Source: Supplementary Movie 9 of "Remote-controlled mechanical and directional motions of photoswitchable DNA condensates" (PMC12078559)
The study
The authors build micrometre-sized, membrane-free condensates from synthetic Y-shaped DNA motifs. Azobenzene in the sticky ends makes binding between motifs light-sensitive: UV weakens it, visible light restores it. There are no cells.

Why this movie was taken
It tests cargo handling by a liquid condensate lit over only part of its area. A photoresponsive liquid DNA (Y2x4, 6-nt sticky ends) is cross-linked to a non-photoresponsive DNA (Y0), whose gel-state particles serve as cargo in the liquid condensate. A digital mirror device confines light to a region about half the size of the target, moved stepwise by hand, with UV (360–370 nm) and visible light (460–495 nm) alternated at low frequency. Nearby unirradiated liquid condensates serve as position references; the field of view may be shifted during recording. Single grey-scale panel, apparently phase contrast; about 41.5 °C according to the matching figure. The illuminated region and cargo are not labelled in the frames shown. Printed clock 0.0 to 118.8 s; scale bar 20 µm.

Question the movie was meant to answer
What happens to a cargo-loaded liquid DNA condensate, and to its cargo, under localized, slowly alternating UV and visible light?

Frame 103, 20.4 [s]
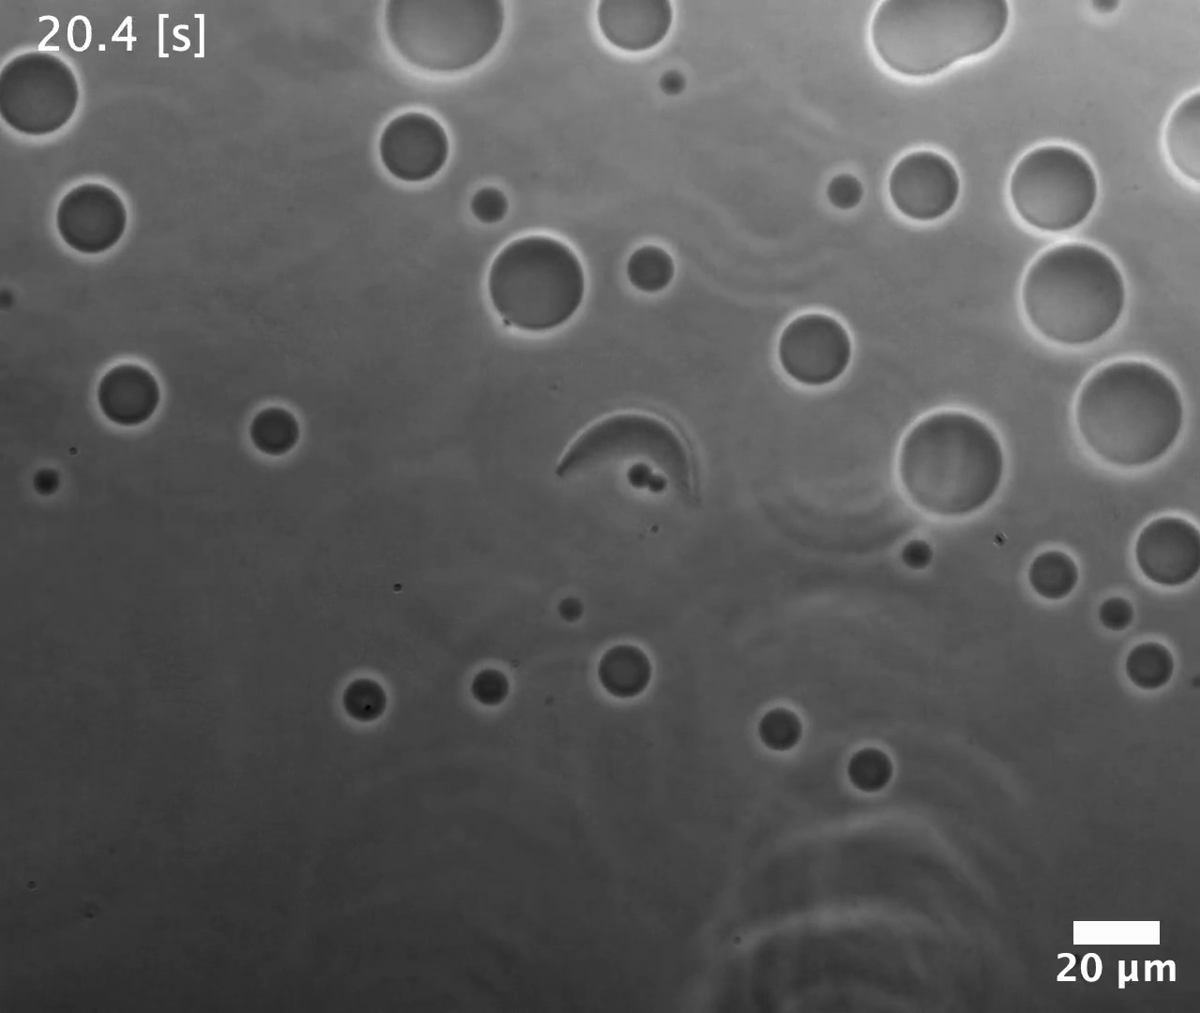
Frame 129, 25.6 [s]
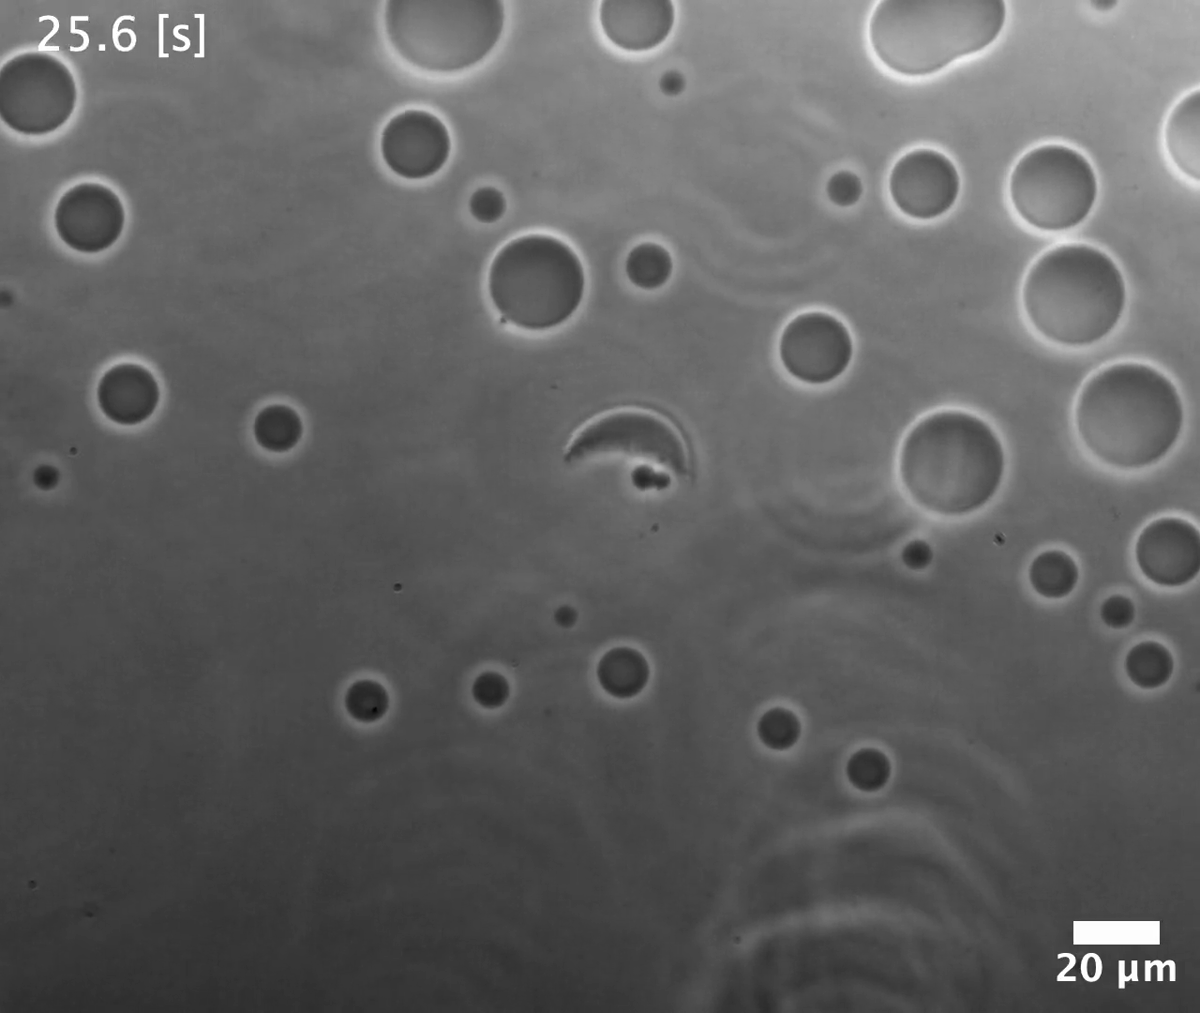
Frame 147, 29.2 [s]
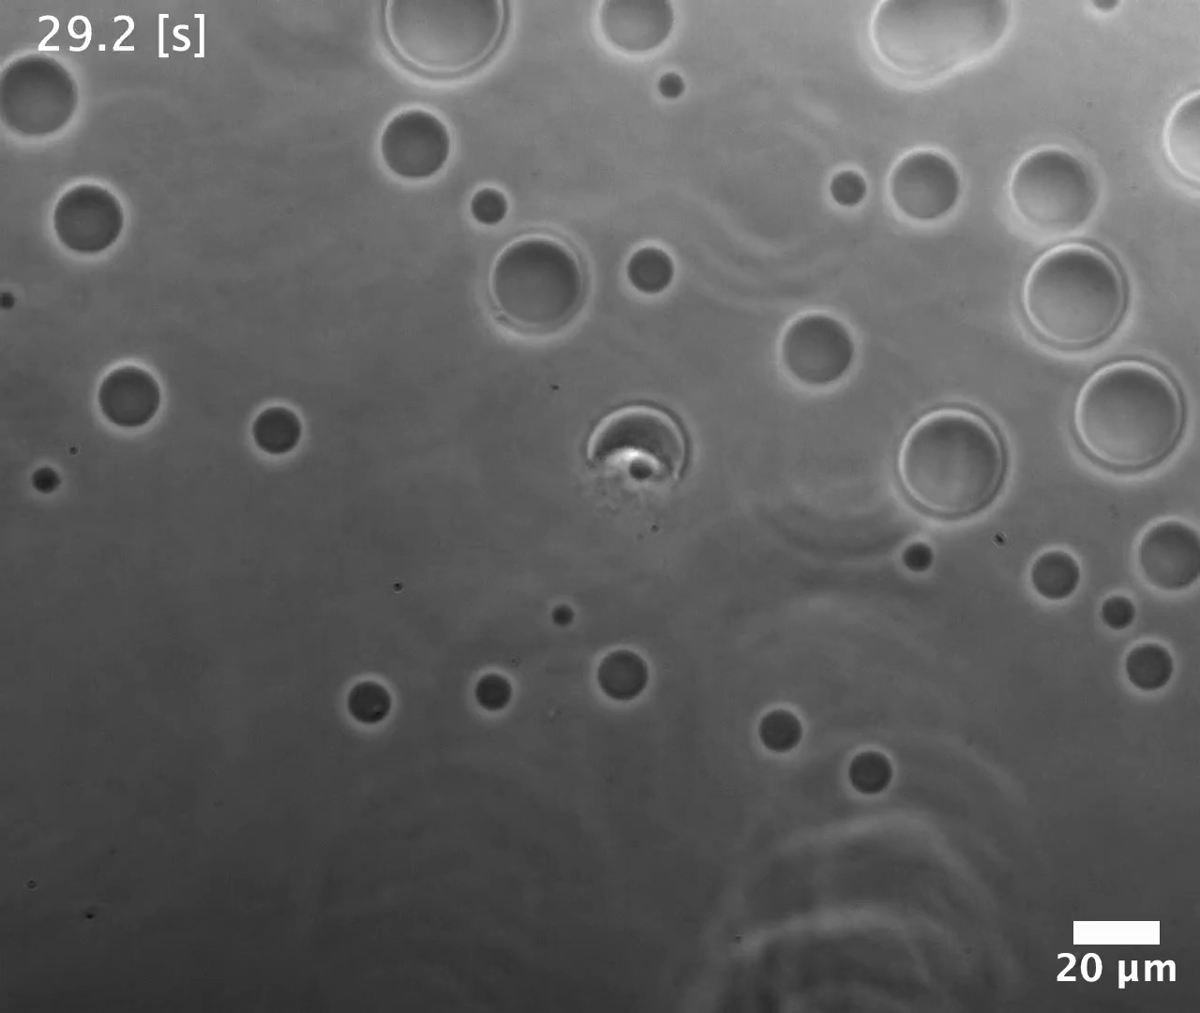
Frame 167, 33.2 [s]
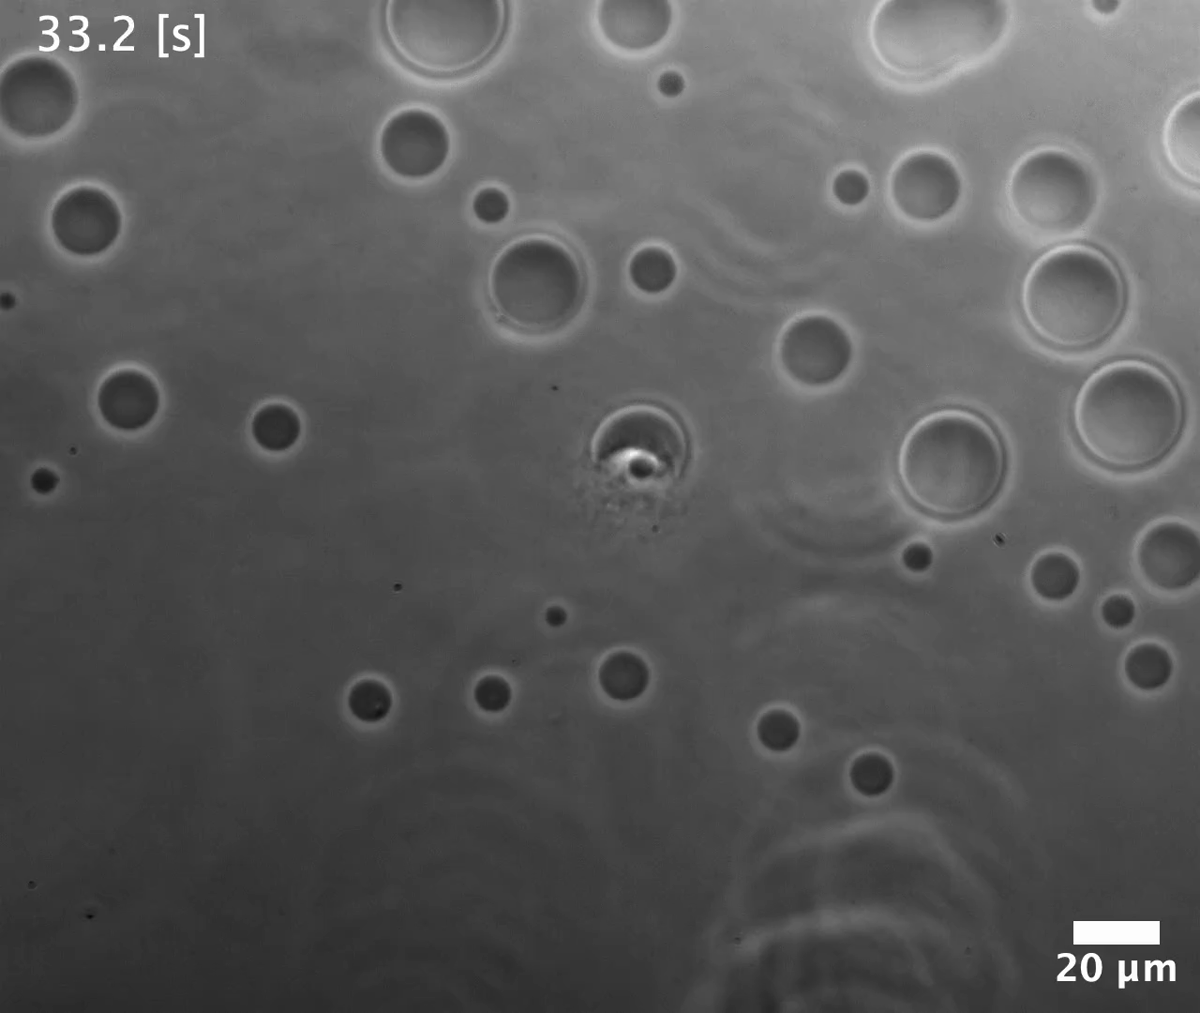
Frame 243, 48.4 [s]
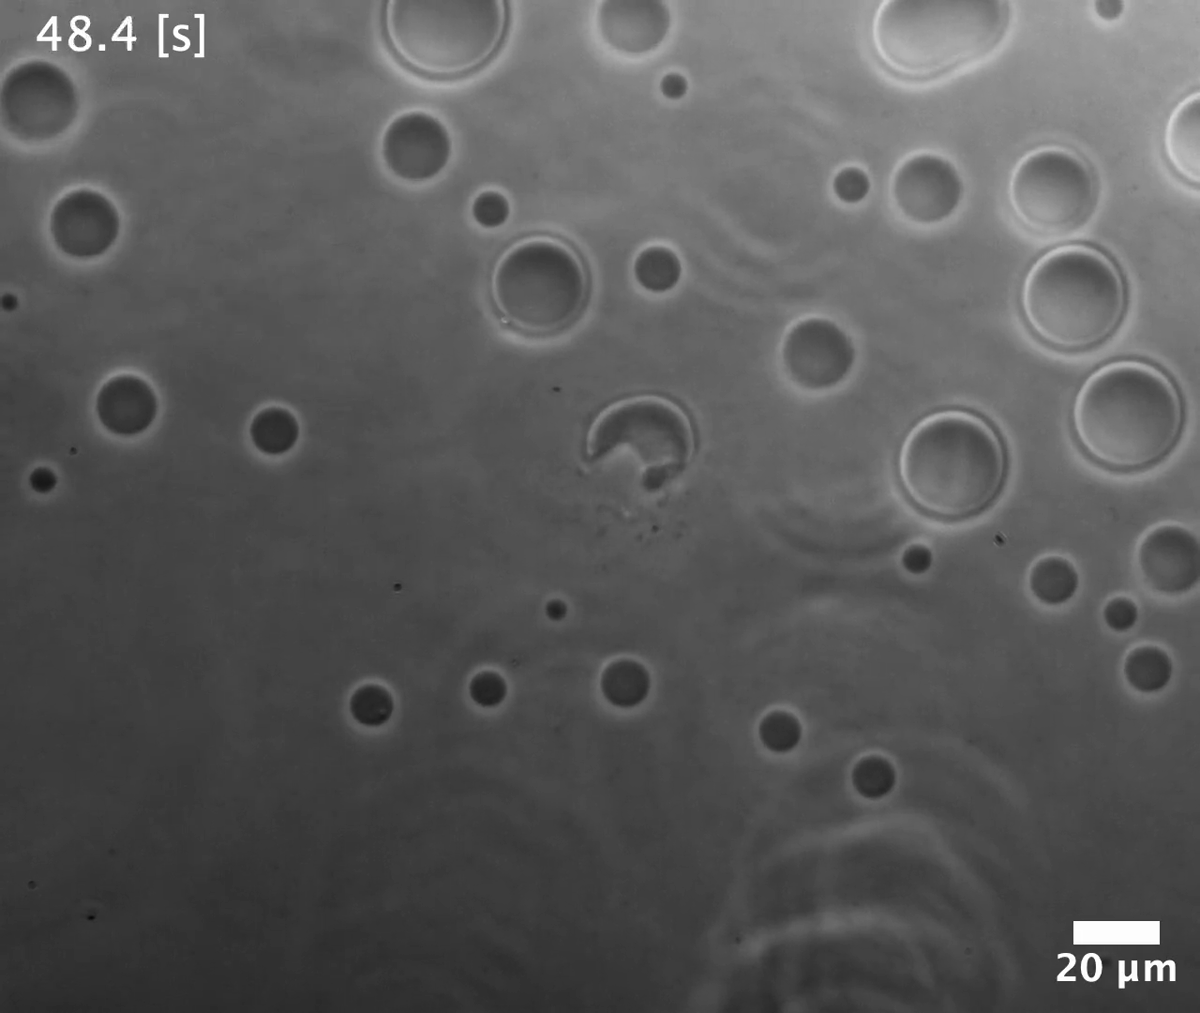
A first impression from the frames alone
The leading edge works as a ratchet: it advances under UV and barely falls back when the rear contracts. Seen: the outer edge advances mainly during loosening (about 17-20, 38-47, 70-76 and 100-102 s) and holds during every contraction, while the arms and rear are drawn in. A free droplet contracting under surface tension should pull in from all sides about its centre of mass. Inference: the unlit front may stay more cohesive or be pinned to the glass, or the rear may be thinner and more mobile. Glass pinning with contact-angle hysteresis would make the substrate part of the motor, which changes what 'swimming' means here.

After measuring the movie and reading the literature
Droplet front rarely falls back; glass ratchet unsupported
In this one movie the front of a light-driven DNA droplet creeps forward and hardly falls back, but over a third of the advance comes in visible-light phases, the paper already plots the asymmetry, and in two companion movies the unlit edge moves back freely, which argues against the glass holding it.

The first reader proposed that the unlit front of a light-driven DNA droplet works as a ratchet, perhaps pinned to glass. The deciding tests for that cause (side view, contact-line imaging, passivated glass) cannot be done from these files. I could test only the motion and whether an unlit edge is free to move back.

I tracked the front after removing the stage shift with neighbouring droplets, with static droplets as control, and read the light setting from filter changes and flashes.

The small fallback is real: the apex travels 13.1 um and loses no more than about 0.5 um in any of five visible-light phases, near the noise. The timing rule is only partly right. UV-setting phases contribute about 7.9 um and visible-setting phases about 5.1 um. The apex clearly advances in 2 of 5 visible phases and changes little in 3; the last of five UV phases gives almost nothing. The larger visible-light gain, at 77-88 s, is partly sideways curling: 3.2 um at one column, 1.5 at another, none at a third. Left of the apex, the edge retracts about 3 um in the final contraction.

The pinning argument assumed that a free contracting droplet must pull its front inward. A crescent's centroid lies just behind its apex, so rounding need not do that. A disc at the starting centroid predicts +1.6, +0.5, +2.6 and +0.9 um in four contractions, against traced +2.3, -0.9, +2.8 and +0.2 um. This fits the two large cases, has the wrong sign in one, and is no better than a perfect hold in the last. The centroid also moves forward 2.0 and 1.1 um in two contractions, so inflow, drag, lag or 3D rounding must add something.

Companion movies speak against a pinned front. In Movie 7 it holds in 1 of 3 visible phases and recoils about 8 and 12 um in 2. In Movie 10 the unlit edge slides about 20 um toward the light. Weak pinning in the cargo sample remains possible. Movie 7 also advances for some seconds after the switch to visible setting, so lag may contribute.

The source already plots the central asymmetry for pooled push-swimmers (Supplementary Fig. 11c); Fig. 7 shows this movie. The nearest other paper opened, PMC11082165, shows condensates pinned or mobile depending on coating.

Conclusion: an ordinary, already plotted asymmetry; the strict phase rule is wrong here and the glass ratchet is unsupported. What remains is a weak hint, from two events in one droplet.

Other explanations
1. Glass pinning with contact-angle hysteresis, about 10%. For: apex falls back 0.5 um or less in 5 of 5 Vis phases; three phases nearly hold; centroid moves forward in two contractions; cargo sample at 41.5 C versus 36.2 C for cargo-free push. Against: apex advances in 2 of 5 Vis phases, and the unlit edge recedes 8-20 um in 2 of 2 companion movies measured. Weak local pinning in this sample is not excluded.
2. Viscous drag or stiffness difference (fluid, thin rear retracts faster than dense front), about 30% as a contributor. Fits arms retracting more than the apex; no fluidity measurement in this movie, untested.
3. Inflow of re-condensing DNA pushing the body forward under Vis, as the Fig. 7a legend suggests, about 25% as a contributor to the two Vis advances. Debris is visible behind but not tracked.
4. Lag of the UV effect into the Vis setting before the flash, about 30% as a contributor. Seen in Movie 7 at 98-111 s. In Movie 9 the 26-33 s advance comes at and after the flash, so lag cannot explain all of it.
5. Drift or focus artefact: under 5% for total travel, about 25% for any single step below 0.6 um (focus step at 29 s; controls).
6. Mere loss of rear mass: rejected for the front, since the outer edge itself moves 13 um; not tested for the centroid.

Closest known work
Nearest: PMC12078559 (the source, opened): same asymmetry plotted in Supp. Fig. 11c, attributed to UV-driven flow with no contact-line idea. What is left as new is only the per-phase record of one droplet, including apex advance in 2 of 5 Vis phases.
PMC11082165 (opened): BSA condensates swim toward conditions that dissolve them by Marangoni flow; pinned on one coating (PEGDA 700), mobile on another (PEGDA 12k). Same: motion tied to dissolution, substrate decides mobility. Differs: no light cycling, and push-swimming goes away from the dissolving side.
PMC9802364 and PMC8003513 (not opened, search abstracts only): droplet transport by asymmetric contact-line friction or ratchet surfaces; engineered surfaces, so a lead only.

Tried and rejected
First kymograph window missed the front and tracked cargo, redone. Droplets B, E and H were dropped from drift because B was lost and E and H wander. Automatic dark-threshold segmentation gave broken masks, replaced by hand outlines, not repeated by a second tracer. The gradient 'edge' tracker was too noisy; halo ridge used. In Movie 7 the small reference was lost at the field shift near 111 s; only later cycles were corrected, with the upper droplet, so the first hold and the 98-111 s advance are less certain. Movie 10 tracking after about 97 s discarded because the reference jumps, and its reference match is weak (about 0.65) after 76 s. Not run: edge tracking in Movie 8, debris flow, side view or passivated glass.

